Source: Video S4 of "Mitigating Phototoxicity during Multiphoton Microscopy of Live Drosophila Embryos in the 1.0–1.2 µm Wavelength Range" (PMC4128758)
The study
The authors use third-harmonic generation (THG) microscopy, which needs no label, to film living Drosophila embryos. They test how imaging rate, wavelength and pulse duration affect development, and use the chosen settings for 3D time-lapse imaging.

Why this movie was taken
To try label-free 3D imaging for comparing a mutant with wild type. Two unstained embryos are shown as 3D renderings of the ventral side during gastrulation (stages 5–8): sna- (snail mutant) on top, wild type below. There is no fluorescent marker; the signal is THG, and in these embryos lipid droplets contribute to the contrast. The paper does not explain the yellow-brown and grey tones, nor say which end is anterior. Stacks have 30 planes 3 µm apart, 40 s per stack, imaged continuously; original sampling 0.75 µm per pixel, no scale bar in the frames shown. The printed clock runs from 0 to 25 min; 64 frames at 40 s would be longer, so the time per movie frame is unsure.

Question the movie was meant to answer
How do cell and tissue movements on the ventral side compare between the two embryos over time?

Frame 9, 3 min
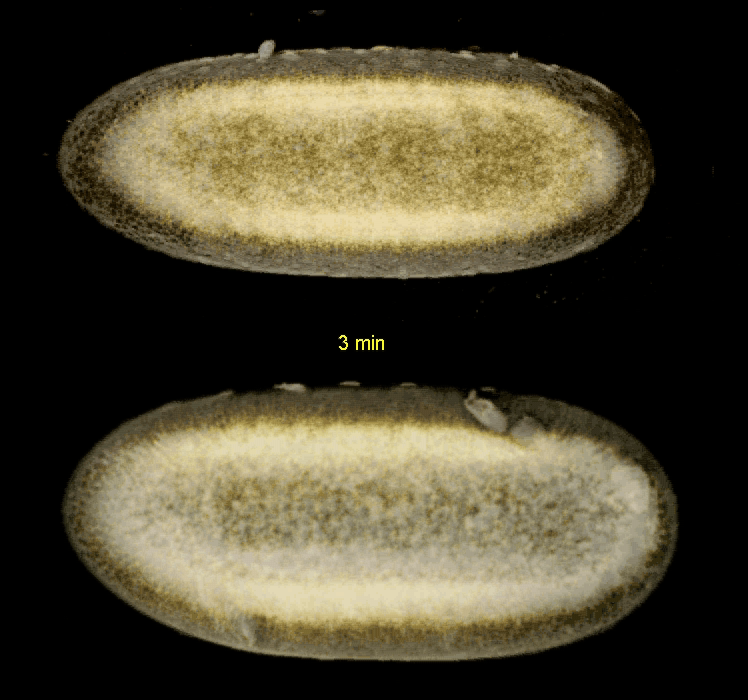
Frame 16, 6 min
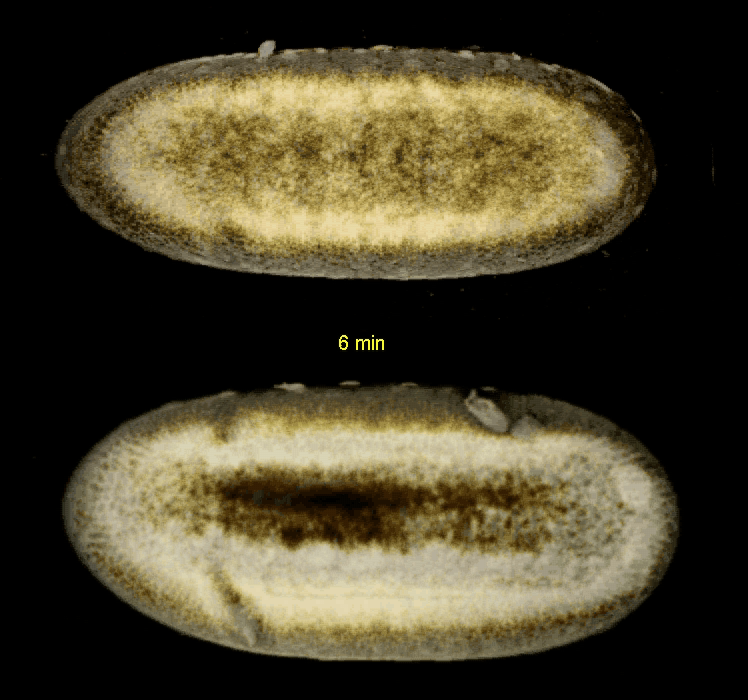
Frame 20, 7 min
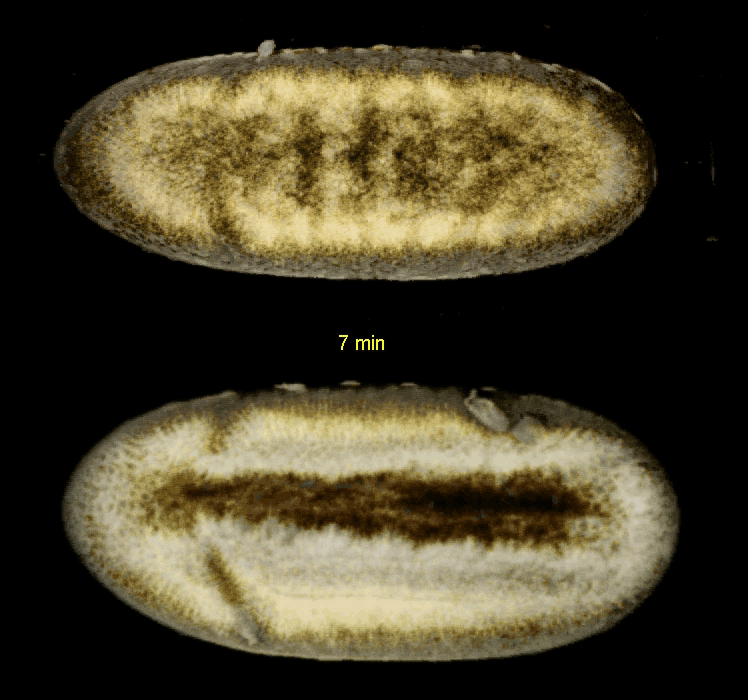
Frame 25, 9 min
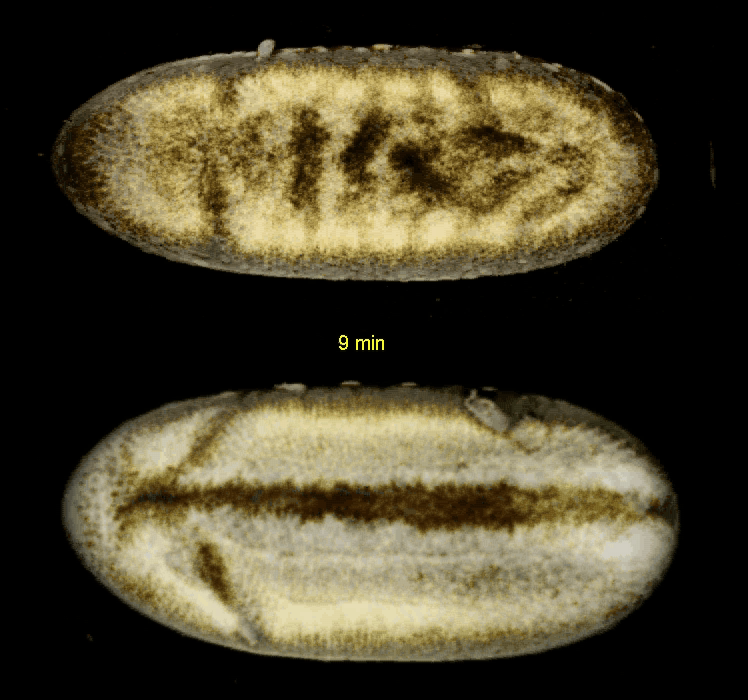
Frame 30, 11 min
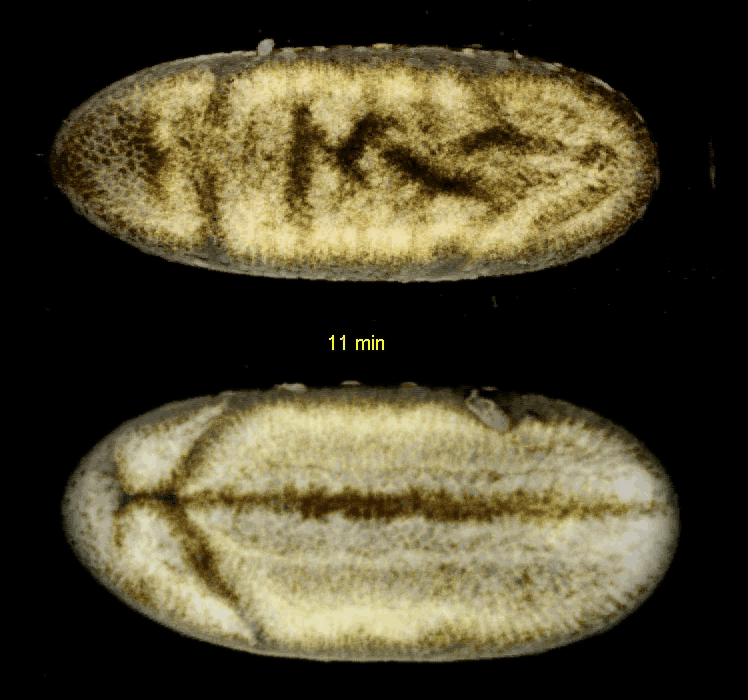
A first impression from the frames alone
Evenly spaced transverse folds appear where a longitudinal furrow should form. Seen: separate transverse dark patches sharpen at frames 17-25, roughly a tenth of embryo length apart, across tissue that forms one longitudinal trough in wild type. The notes measured little axial shortening between them at first. Established: snail mutants lack normal ventral apical constriction, while pair-rule patterning of the trunk continues. Inference: segmental differences in tension or stiffness may set buckle sites that normal mesoderm invagination hides.

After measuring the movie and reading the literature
Cross-wise dents in a furrow-less fly embryo
In the one snail mutant fly embryo filmed, the belly tissue that should fold inward along one long groove instead sinks at five separate spots, two of them clearly crosswise, roughly a tenth of the visible embryo apart, and these later merge into a crooked groove; what sets the spacing is untested.

What cannot be tested here comes first: there is one snail embryo, no stripe marker, no membrane or myosin signal and no mutant lacking segmentation. The cause of the pattern is therefore open.

What is seen. In the wild type the prospective mesoderm sinks as one long trough. In the snail embryo the midventral sheet sinks at five separate sites. The two strongest deepen more than tenfold over baseline, and all five reach half depth at frames 19-20, together with the cephalic furrow. They move with the tissue, sharpen, and from about frame 30 join into a crooked, mostly longitudinal groove.

The first reader's wording is too strong. Only 2 of 5 sites are clearly transverse; a third is weak and transverse in 4 of 8 frames, one is round and then turns diagonal, and one lies nearly along the axis. The four gaps are 60, 56, 59 and 71 px, about a tenth of the visible embryo and 36-46 um by the Figure 5C bar. They are more even than chance at p about 0.03 after picking the sites, but counting every minimum the regularity is no better than in wild type. The remark on little early axial shortening holds: 305-425 is unchanged to frame 19 and then lengthens, while 305-365 shortens by 5% over frames 17-25.

What might set the spacing. The gap is close to two parasegments (3.6 cells each; cell width assumed). In the upper part of the band a faint profile at frames 1-6 predicts the later sites (r up to 0.68), but in the lower part it does not (r 0.18-0.24). The wild-type furrow shows the same register at frames 17-25 (r up to 0.75), but not before, when it is negative, nor after, nor in rows away from the furrow; corrected over time windows p is 0.044. Flank bands do not line up with the ventral sites. I put a segmental bias at about 0.3 as an explanation. A purely mechanical wavelength and patchy residual constriction, which indentation can trigger in this same allele, are each about as likely. Buckling under axial trunk compression is less likely.

The source paper says 'uncoordinated ventral cell movements and limited invagination', and Figure 5C, the one figure of this experiment, displays the bands without measuring them. The nearest paper opened, PMC12527948, shows ectopic head-trunk folds when the cephalic furrow is missing. What is left as new is a spaced series of early midventral dents in one snail embryo. Older closed papers on snail could already describe irregular folds. Several snail embryos with a pair-rule reporter would show whether the sites recur.

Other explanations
1. Mechanical wavelength: spacing set by sheet thickness, curvature and yolk support, no segmental cue. For: merging and coarsening later. Against: no overall axial shortening at onset. About 0.3. Needed test: same spacing without pair-rule function; cannot be run here.
2. Patchy residual contractility: local constriction that spreads. In snail embryos of this same allele, local indentation triggers Fog-dependent constriction (PMC5264015). For: oblique and round sites, and the authors' 'uncoordinated' movements. Against: seeds need not be regular, though four gaps may be so by chance. About 0.3. Needed test: myosin imaging.
3. Artefact of shading, lipid loss or fixed stripes: about 0.05 for the dents. They sharpen into lines with converging flanks and move (305 to 298, 364 to 351), and the two embryos' profiles do not share a fixed pattern. The early (frames 1-6) profile could be a static or lipid pattern; not excluded.
4. Cell division or rounding in uninternalised cells: not resolved; about 0.05.

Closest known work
Nearest, PMC12527948 (opened at passages): btd, eve and prd mutants without a cephalic furrow form ectopic folds near the head-trunk boundary at about 35% germband extension. Same: folds where a planned invagination is missing. Differs: one site, later, other mutants. PMC12527943 (opened at passages): eve1 loss gives passive head-trunk buckling, abrupt and broad.
PMC4846315 (opened at passages): snail twist double mutants do not constrict or internalise ventral cells; no spaced dents in the passages found. PMC5264015 (opened at passages): snail IIG05, indentation rescue; no spaced dents in the passages found. PMC11081494 (opened at passages): uninvaginated mesoderm in snail mutants stays at the surface; no folds found. PMC4915814 (opened at passages): parasegment width only. PMC2758545 and PMC7054018 (opened at passages): nothing on a spaced series.
Left as new: a series of discrete midventral dents, early and roughly spaced, in one snail embryo. Leptin and Grunewald 1990 and Leptin 1991 were not readable here and may describe irregular folds in snail embryos.

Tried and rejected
Fixed stripes shared by both embryos: rejected (profile correlation near zero or negative at frames 1-15). Repeated or spliced frames: frame differences vary smoothly. Overall trunk compression at onset: not supported. Circumferential bands in register with ventral sites: weak. Regularity of all minima: no better than wild type. Early register: half of the row bands tested fail. Shared wild-type register: transient, row-dependent, family-wise p 0.044. Search for mitosis or tribbles in snail embryos: nothing useful.

